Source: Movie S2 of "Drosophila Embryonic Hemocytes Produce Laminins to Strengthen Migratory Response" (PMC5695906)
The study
The authors film hemocytes (embryonic macrophages) in living Drosophila embryos and test what laminins, which are extracellular matrix proteins, do in their migration. LanB1 encodes the β subunit shared by both fly laminins.

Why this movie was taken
It compares hemocytes along the ventral nerve cord (VNC), on its dorsal and ventral sides, in two genotypes. Top panel: control. Bottom panel: LanB1def, homozygous for a deficiency removing LanB1. Lateral views of stage 12 embryos. Green is GFP-Moesin, an actin-binding reporter, driven in hemocytes by srpH-Gal4; the grey image is probably transmitted light (not stated). Confocal images every 60 s, 10 frames/s, 120 min according to the legend. Scale bars 50 µm. Each panel has a colour bar labelled Time, probably a key for time-coloured tracks (not stated). The first and last frames of the file look nearly the same, so the file may not be one continuous run; this is unsure.

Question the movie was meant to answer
How do hemocytes move along the VNC in control and LanB1 embryos, and does their movement differ?

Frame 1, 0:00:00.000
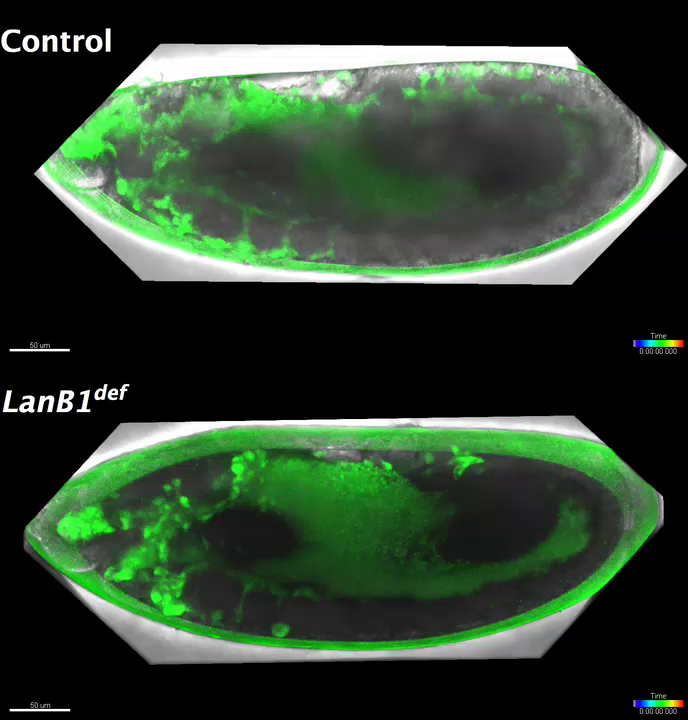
Hemocytes, the embryo's macrophages, arise in the head mesoderm and spread through the body, engulfing dying cells and secreting matrix. In other work, head-derived hemocytes travel rearward along both faces of the ventral nerve cord (VNC), while another group enters the tail and advances forward. They crawl using actin-rich protrusions, which GFP-Moesin reports, and need open space, guidance cues such as Pvr ligands, and something to grip. Laminin could provide that grip, or could shape the spaces between tissues. Removing LanB1, the β subunit shared by both fly laminins, tests whether hemocytes need it to advance.

Both embryos lie with the head to the left and the VNC along the lower side. In the control, hemocytes already form a nearly continuous stream on the ventral VNC face, reaching close to mid-embryo, and thin columns of signal span the cord, probably cells or processes in segmental channels. In the mutant, hemocytes have left the head mass but bunch at the front of the cord; ahead lie one or two small bodies and one isolated, rounded cell. Signal lines the dorsal face there too: one process hangs from it through most of the cord, and a short stub points down above the isolated cell, so at least two channels already admit processes. This suggests delayed or poorly sustained ventral advance, though one frame cannot exclude a small age difference. The diffuse central glow and bright rim are probably yolk and eggshell autofluorescence, not hemocytes.

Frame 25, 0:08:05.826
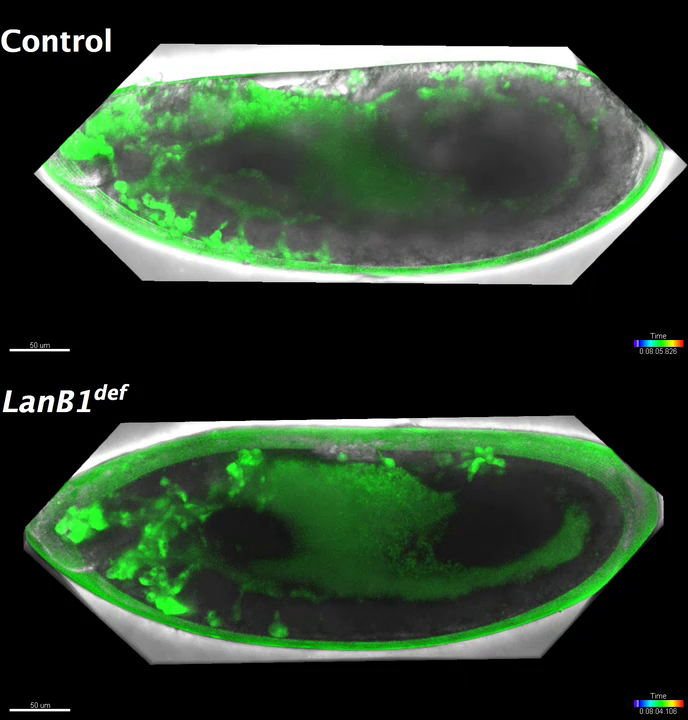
Hemocytes in both embryos are remodelling their actin and probing their surroundings more than they are gaining ground; eight minutes is short for cells that typically crawl a few micrometres per minute or less. In the control, the leading cells hold roughly the same position on the ventral VNC face, while the nerve-cord tissue beneath them slides several micrometres headward and the tissue farther back slides more. Germ band retraction, typical of stage 12, probably drives this, so holding still already means moving over the segment below. Just behind the front, signal once spread along that face becomes more upright, joining the thin columns across the cord. Farther back, one cell raises a bright, pointed protrusion away from the ventral surface.

In the mutant, the cluster at the front of the cord reshapes but stays put. By two minutes a fine thread from the dorsal face reaches the isolated cell; it then parts, leaving the cell teardrop-shaped with a shrinking point toward the cord. The cell may therefore have come down that channel, or was briefly joined to a dorsal neighbour. The other dorsal process keeps hanging in its channel. Hemocytes on the opposite side, toward the tail, stay branched and change shape. Protrusion survives without LanB1, but stalling cannot yet be distinguished from slow movement.

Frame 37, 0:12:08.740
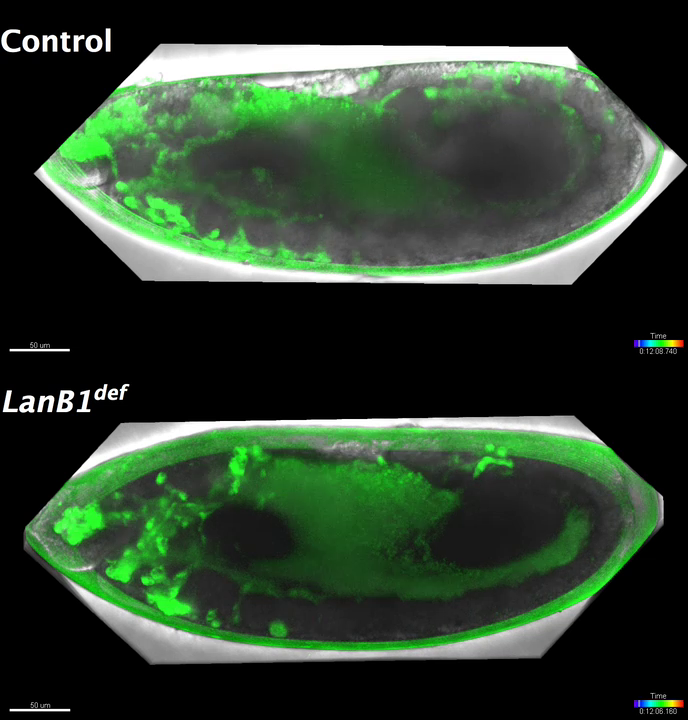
Hemocytes in both embryos are cycling between extending and retracting protrusions. In the control, the processes spanning the cord shorten or fade while actin-rich signal settles along the ventral face, as if cells had probed the segmental channels and then drawn back, although cells leaving the focal plane could look similar. The cell with the pointed protrusion has rounded up. The main ventral front barely advances, but faint signal appears about one segment ahead, probably a process or an out-of-focus cell. On the dorsal face, a fine process now ends in a small bright tip slightly farther rearward.

In the mutant, the isolated cell reels in the last of its point, the remnant of the broken dorsal thread, and becomes nearly spherical without moving. Losing that link neither frees it to travel nor pulls it back, so something already holds it on the ventral face; rounding could also reflect division or engulfed debris. The front cluster still holds its place, the neighbouring process still hangs from the dorsal face, and hemocytes opposite keep changing shape.

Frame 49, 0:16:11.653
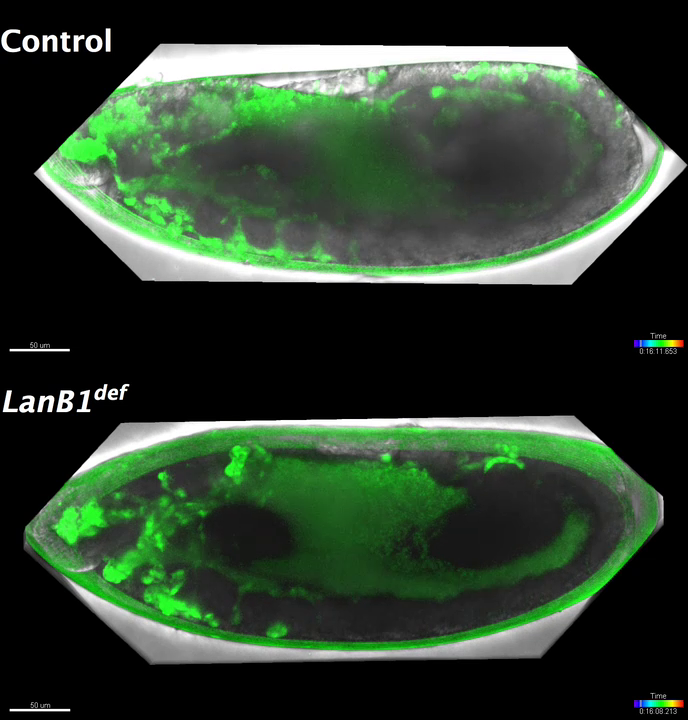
Hemocytes in both embryos re-extend after the retraction seen earlier, and in the mutant this now brings a small gain in reach. In the control, thin actin-rich columns again span the cord behind the ventral front, while signal on the dorsal face above them strengthens. Such quick return suggests repeated probing of the same segmental channels, or cells shifting through the focal plane, rather than lasting withdrawal. The leading ventral cells hardly advance.

In the mutant, the cluster at the front of the cord stretches a tapered arm rearward along the ventral surface, reaching the small cells that had sat just ahead of it. The process from the dorsal face still hangs in its channel, its tip swollen close to the ventral side, so that channel stays accessible without LanB1. The isolated cell flattens and becomes irregular without dividing visibly or travelling, which makes its rounding look like a reversible shape change. Protrusion and some spreading therefore persist; whether they can sustain migration remains open.

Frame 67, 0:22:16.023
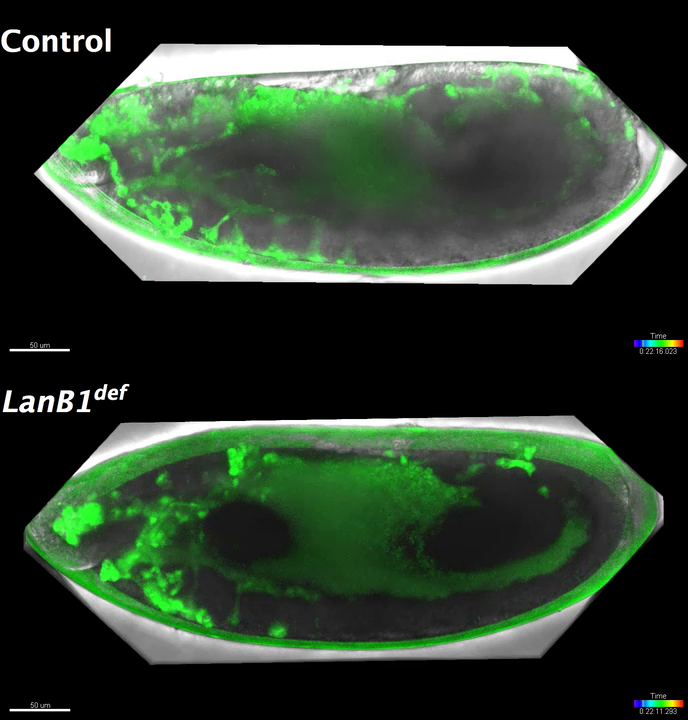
Control hemocytes now turn protrusion into modest forward travel along the ventral VNC face. The control's leading bright cell moves rearward by roughly 10 µm in six minutes, a plausible crawling speed, while the cord tissue just ahead slides headward beneath it. Just behind it, a fresh actin-rich column rises into the cord as columns nearer the head thin, so channel probing appears to follow the advancing front. Farther back, a cell sends a forked process up from the ventral face.

In the mutant, the cluster's arm stays extended and fuses with the small cells ahead, and a brighter body gathers at its end. Hemocytes are therefore feeding forward into the new reach, although the foremost point hardly moves. The isolated cell stays in place, and the process into the cord persists. Weak traction or tight space both still fit.

Mutant hemocytes opposite the cord shift tailward, but nearby cells and the yolk edge shift similarly, while the ventral tissue toward the tail slides headward in both embryos. That pattern is germ band retraction, which is probably carrying them, so this is poor evidence of crawling without laminin.

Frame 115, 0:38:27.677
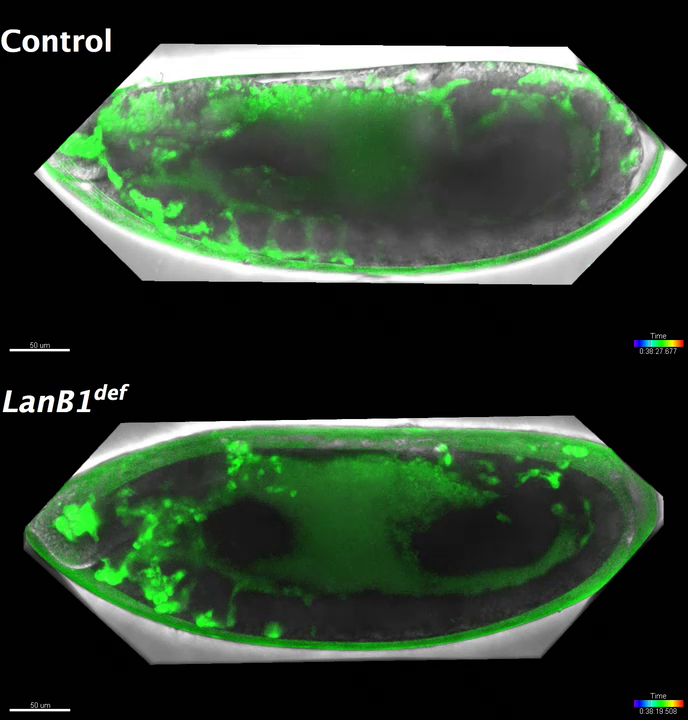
Control hemocytes are filling in behind their front while the mutant's ventral front remains held up. In the control, bright actin-rich signal now occupies the place about one segment ahead where only faint signal lay before, roughly 25 µm in 16 minutes, so probing has probably been followed by cell bodies. Behind it, evenly spaced columns span the cord and meet signal on its dorsal face, like rungs of a ladder. Their segmental spacing and persistence favour occupied channels over chance focal shifts.

In the mutant, the main cluster bunches back toward the head, leaving its leading cell separated by a gap with hardly any gain. The isolated cell still has not travelled. Yet the process from the dorsal face has strengthened and spans most of the cord, arguing against complete blockage there; poor traction or locally tight ventral spaces remain possible.

Tailward, hemocytes and yolk edge shift together in the mutant, consistent with germ band retraction. Some cells outpace the yolk, but tissue could still be carrying them.

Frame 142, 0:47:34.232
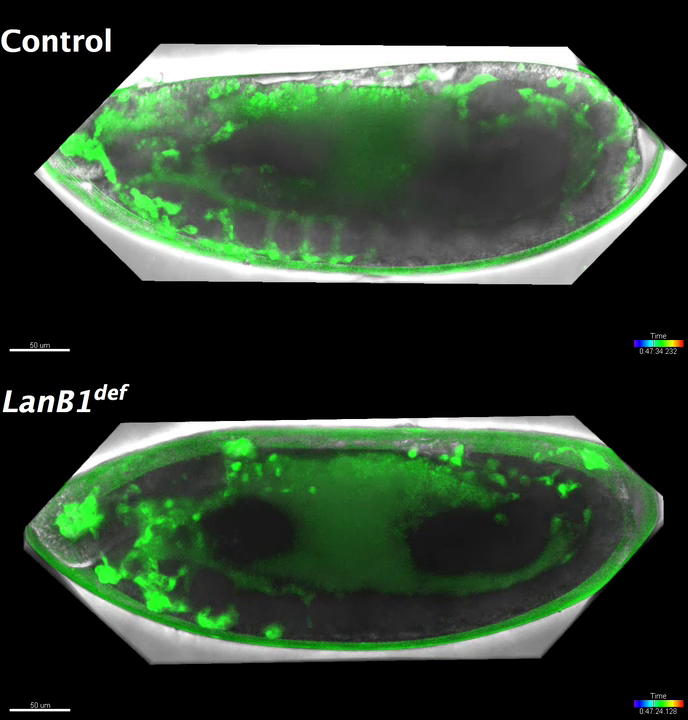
Control hemocytes are consolidating their hold on the VNC more than extending it. Their leading ventral cells gain only a few micrometres in nine minutes, but the two foremost columns brighten across the cord, and faint actin-rich signal appears roughly a segment ahead. This resembles the earlier sequence of probing first and filling later.

In the mutant, the long process that had spanned the cord since the start is drawn down to the ventral side. A small bright cell appears between its foot and the cluster's leading cell, then the process lets go of the dorsal face within about two minutes and collapses into a second lobe of that cell. The leading body thereby reaches about 15 µm farther toward the isolated cell while its rear barely moves. It has probably been joined by the process's owner, a cell that crossed the cord, rather than having crawled. The isolated cell stays put. A faint process farther along the cord hints at probing elsewhere.

Tailward, connected mutant hemocytes separate and round up while the nearby yolk edge hardly shifts. This looks like their own retraction rather than tissue carrying them.

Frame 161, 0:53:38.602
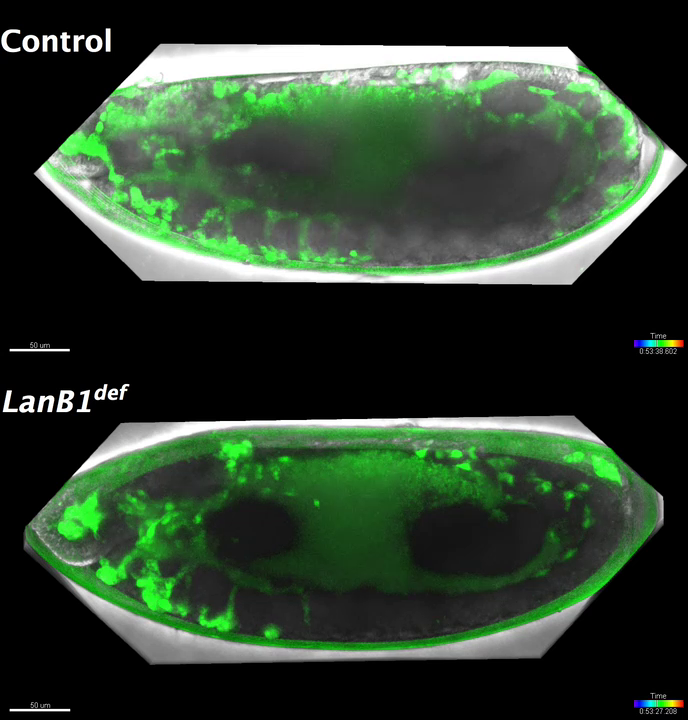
Control hemocytes are taking up more of the VNC, while mutant hemocytes still extend into it without their ventral cell bodies advancing. In the control, a small rounded bright cell appears at the ventral front by mid-interval, and thin signal continues some 10 µm ahead of it, where only faint signal lay before; the cell then holds its place. Behind it the columns persist, and signal along the dorsal face now links the tops of two of them. Near the cord's tail end, a small body drops from mid-cord to the ventral face within about two minutes, an early sign that tail hemocytes also cross the cord. Its strand shifts about 17 µm headward, but the surrounding tissue moves at the same pace, so germ band retraction carries it.

In the mutant, a process again spans the cord, now from the cluster's leading cell to the dorsal face. The faint process farther along the cord has also strengthened, beyond the isolated cell, which still has not travelled. Some channels are therefore repeatedly accessible without LanB1. This weakens complete blockage as the explanation and leaves poor traction, or passages too tight for most cell bodies.

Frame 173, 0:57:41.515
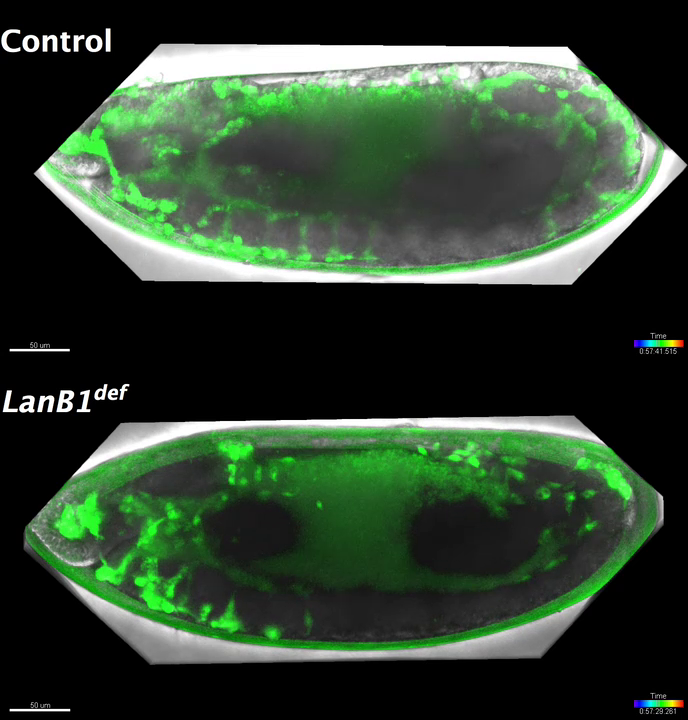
Control hemocytes are opening up another segment of the VNC. Thin signal that reached past the rounded front cell has become a broad-based, actin-rich foot on the ventral face, about 15 µm beyond that cell's former position, and a faint column now rises from it across the cord. The column nearest the head thins meanwhile, matching the earlier pattern of channel use following the front. At the cord's tail end, an upright strand now links the dorsal face to the body that had settled ventrally; it drifts headward only as far as the retracting tissue.

In the mutant, the leading cell shortens its process and gathers into a broad triangle, its rear drawn forward and its centre some 8 µm farther along. It has detached from the small cells behind it, so laminin-free hemocytes can make limited body movement, which argues against complete inability to grip. The isolated cell still stays put, and the process beyond it shortens into a spindle. On the dorsal face near the tail, mutant hemocytes advance about 15 µm toward the head in four minutes, faster than the tissue slides, so some crawl along that face without LanB1.

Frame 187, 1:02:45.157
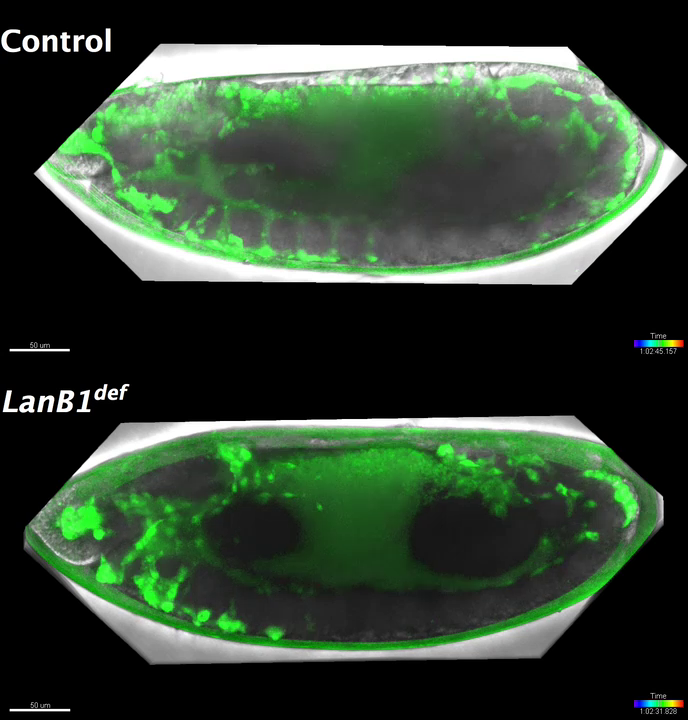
Control hemocytes are consolidating the segment they just opened while their tail group starts forward. The broad actin-rich foot at the ventral front draws together into a small, rounded body without falling back. The column above it persists, and faint dorsal signal now joins its top to the column behind, so the ladder is extending along both faces of the VNC. At the tail end the upright strand is lost, but small bodies stay on the ventral face where it stood, and the foremost dorsal cells move about 20 µm headward, clearly more than the retracting tissue. Tail hemocytes are thus crossing the cord and crawling along its dorsal face, not simply withdrawing.

In the mutant, the leading cell loses its upright peak and settles into a low, rounded mass with almost no advance. The process beyond the isolated cell fades, and that cell barely shifts. The tail's dorsal leaders gain about 15 µm but slow as the tissue stops sliding.

Opposite the cord, one mutant hemocyte moves roughly 16 µm tailward in five minutes, catching up with its neighbours while the nearby yolk edge hardly shifts. If it crawls rather than being carried, the VNC defect is not a general loss of motility, and local grip or space would matter more.

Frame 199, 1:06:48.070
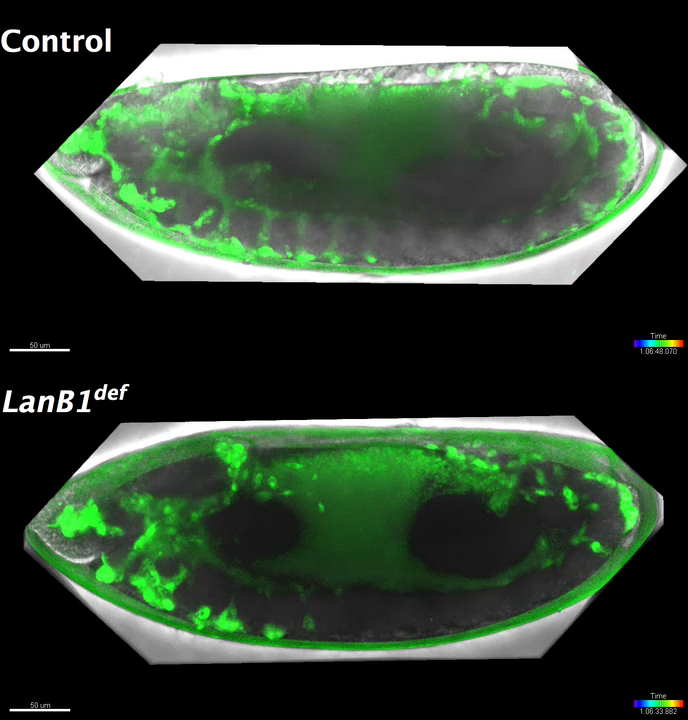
Control hemocytes at the ventral front are concentrating their actin into separate bodies, roughly one per segment, while the tail group crawls forward along the dorsal face. The front cell holds its place while the nearly continuous ventral signal behind it breaks up; the columns thin, and the newest dorsal link fades. The cells have probably drawn their processes back around bases at the channel mouths, though focus could contribute. Meanwhile the foremost dorsal cell from the tail gains about 14 µm in four minutes, while the tissue there slides only slightly.

In the mutant, the leading cell raises a small peak again and the isolated cell broadens, but neither travels clearly. Beyond them, the faded process within the cord returns as a compact patch, perhaps a small cell body, again showing access without lasting advance. The tail's dorsal leaders have stopped gaining.

Near the mutant's tail, one hemocyte rounds up and shifts about 10 µm toward the ventral side, leaving a branched process beside it, while the yolk edge barely moves. Opposite the cord, the previously rounded cell elongates tailward. Both support motility without LanB1, though tissue could still be carrying them.

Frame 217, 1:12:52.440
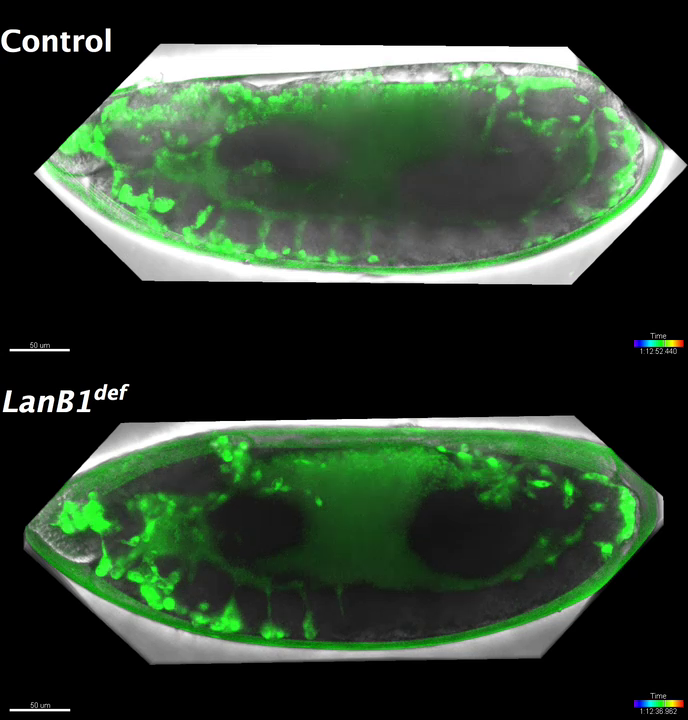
Hemocytes in both embryos push processes back through the VNC, and the mutant now builds a short ladder much like the control's. In the control, the thinned columns recover at the same segmental positions and the foremost one descends from the dorsal face toward the front cell, which holds its place. The earlier thinning was thus a reversible phase, not abandonment. From the tail, the foremost dorsal cell gains another 20 µm or so, more than 3 µm per minute.

In the mutant, fine threads lengthen from the dorsal face over several minutes. One comes to span the cord down to the isolated cell; another joins the compact patch, which brightens and stretches to the ventral face. A third hangs partway down one segment farther along, and the leading cell sharpens its peak. Channels therefore open and admit processes without LanB1, further weakening simple blockage. The patch, persisting and now touching the ventral surface, is probably a cell body arriving through a channel, tempering the view that probes never become occupation. The isolated and leading cells still make no clear rearward gain, and the tail's dorsal leaders stay where they stopped, so sustained travel along either face of the cord is the weak step.

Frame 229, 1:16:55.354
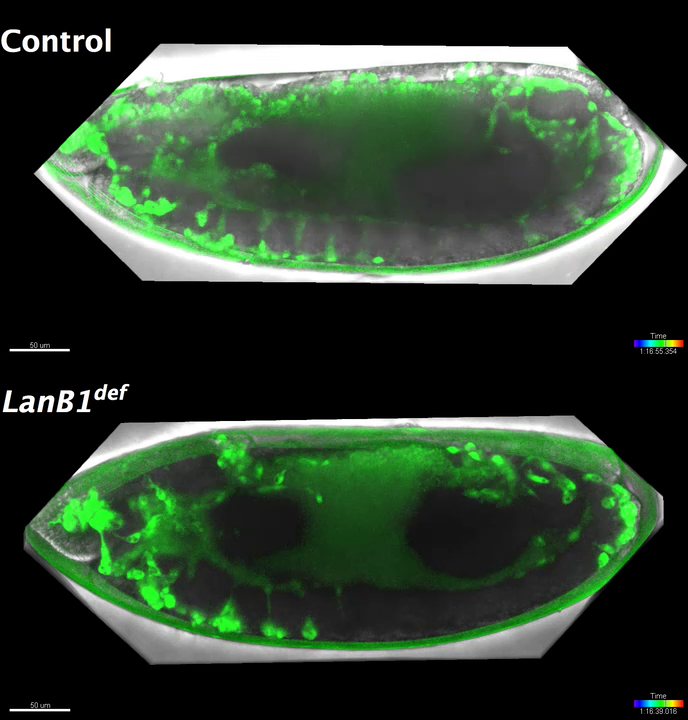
Hemocytes in the mutant lose one thread from the VNC, and its cell seems to stay on the far side. The thread above the compact patch disappears within about two minutes, and the patch gathers into a teardrop-shaped body on the ventral face and holds there. This supports the earlier guess that a cell arrived through a channel, and suggests it gripped well enough to stay after losing its dorsal link. The thread above the isolated cell thins and nearly lets go, the farthest one dims at about the same length, and the leading cell keeps its peak without advancing. Mutant occupation of the ventral face may therefore grow partly by cells crossing from the dorsal side rather than by crawling along it.

In the control, the front cell gains roughly 4 µm while the column behind it fades. One column back, signal condenses into an upright, broad-based body at the ventral surface, and nearer the head a long cell rounds up. Control cells too are drawing in processes, so retraction alone does not mark the laminin defect.

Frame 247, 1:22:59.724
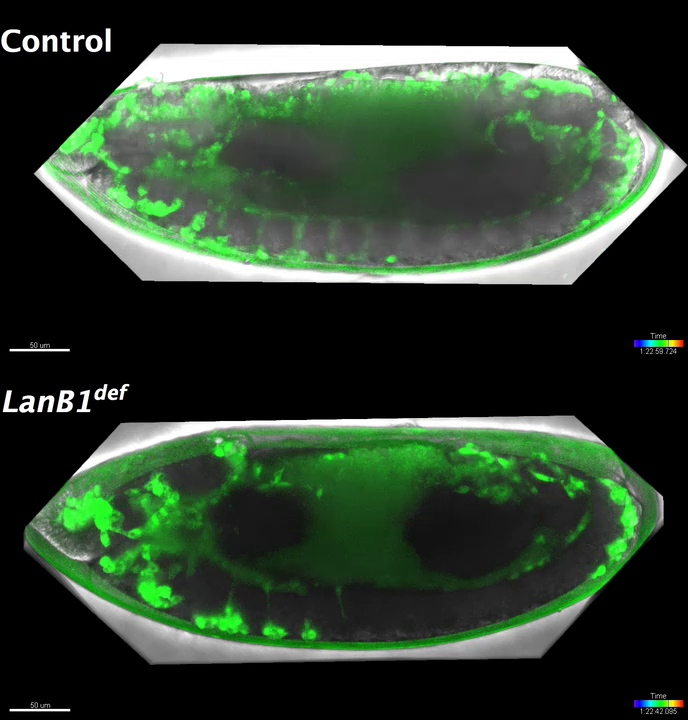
Control hemocytes resume forward travel, while the mutant's keep probing the VNC without ventral gain. The control's small front cell moves about 11 µm rearward in six minutes, around 2 µm per minute, so its earlier pauses were not a limit on its crawling; the tissue beneath it now hardly moves, so this is true travel. Behind it, the upright ventral body shrinks as signal strengthens higher in the same column and along the dorsal face, as if actin or cell bodies were shifting up through the channel, though focus could contribute.

In the mutant, the leading cell spreads at its base and merges with the small cells behind it, keeping a thin peak. The isolated cell and the patch beyond it become compact but hold position. Meanwhile the farthest dorsal thread brightens and lengthens by a few micrometres, ending freely, and has not delivered a body so far.

Near the mutant's head, the bridge between the head mass and a ventral cell thins, beads and parts; its upper piece draws back toward the mass. Contractility therefore persists, and cell-cell attachment may compete with weak forward traction.

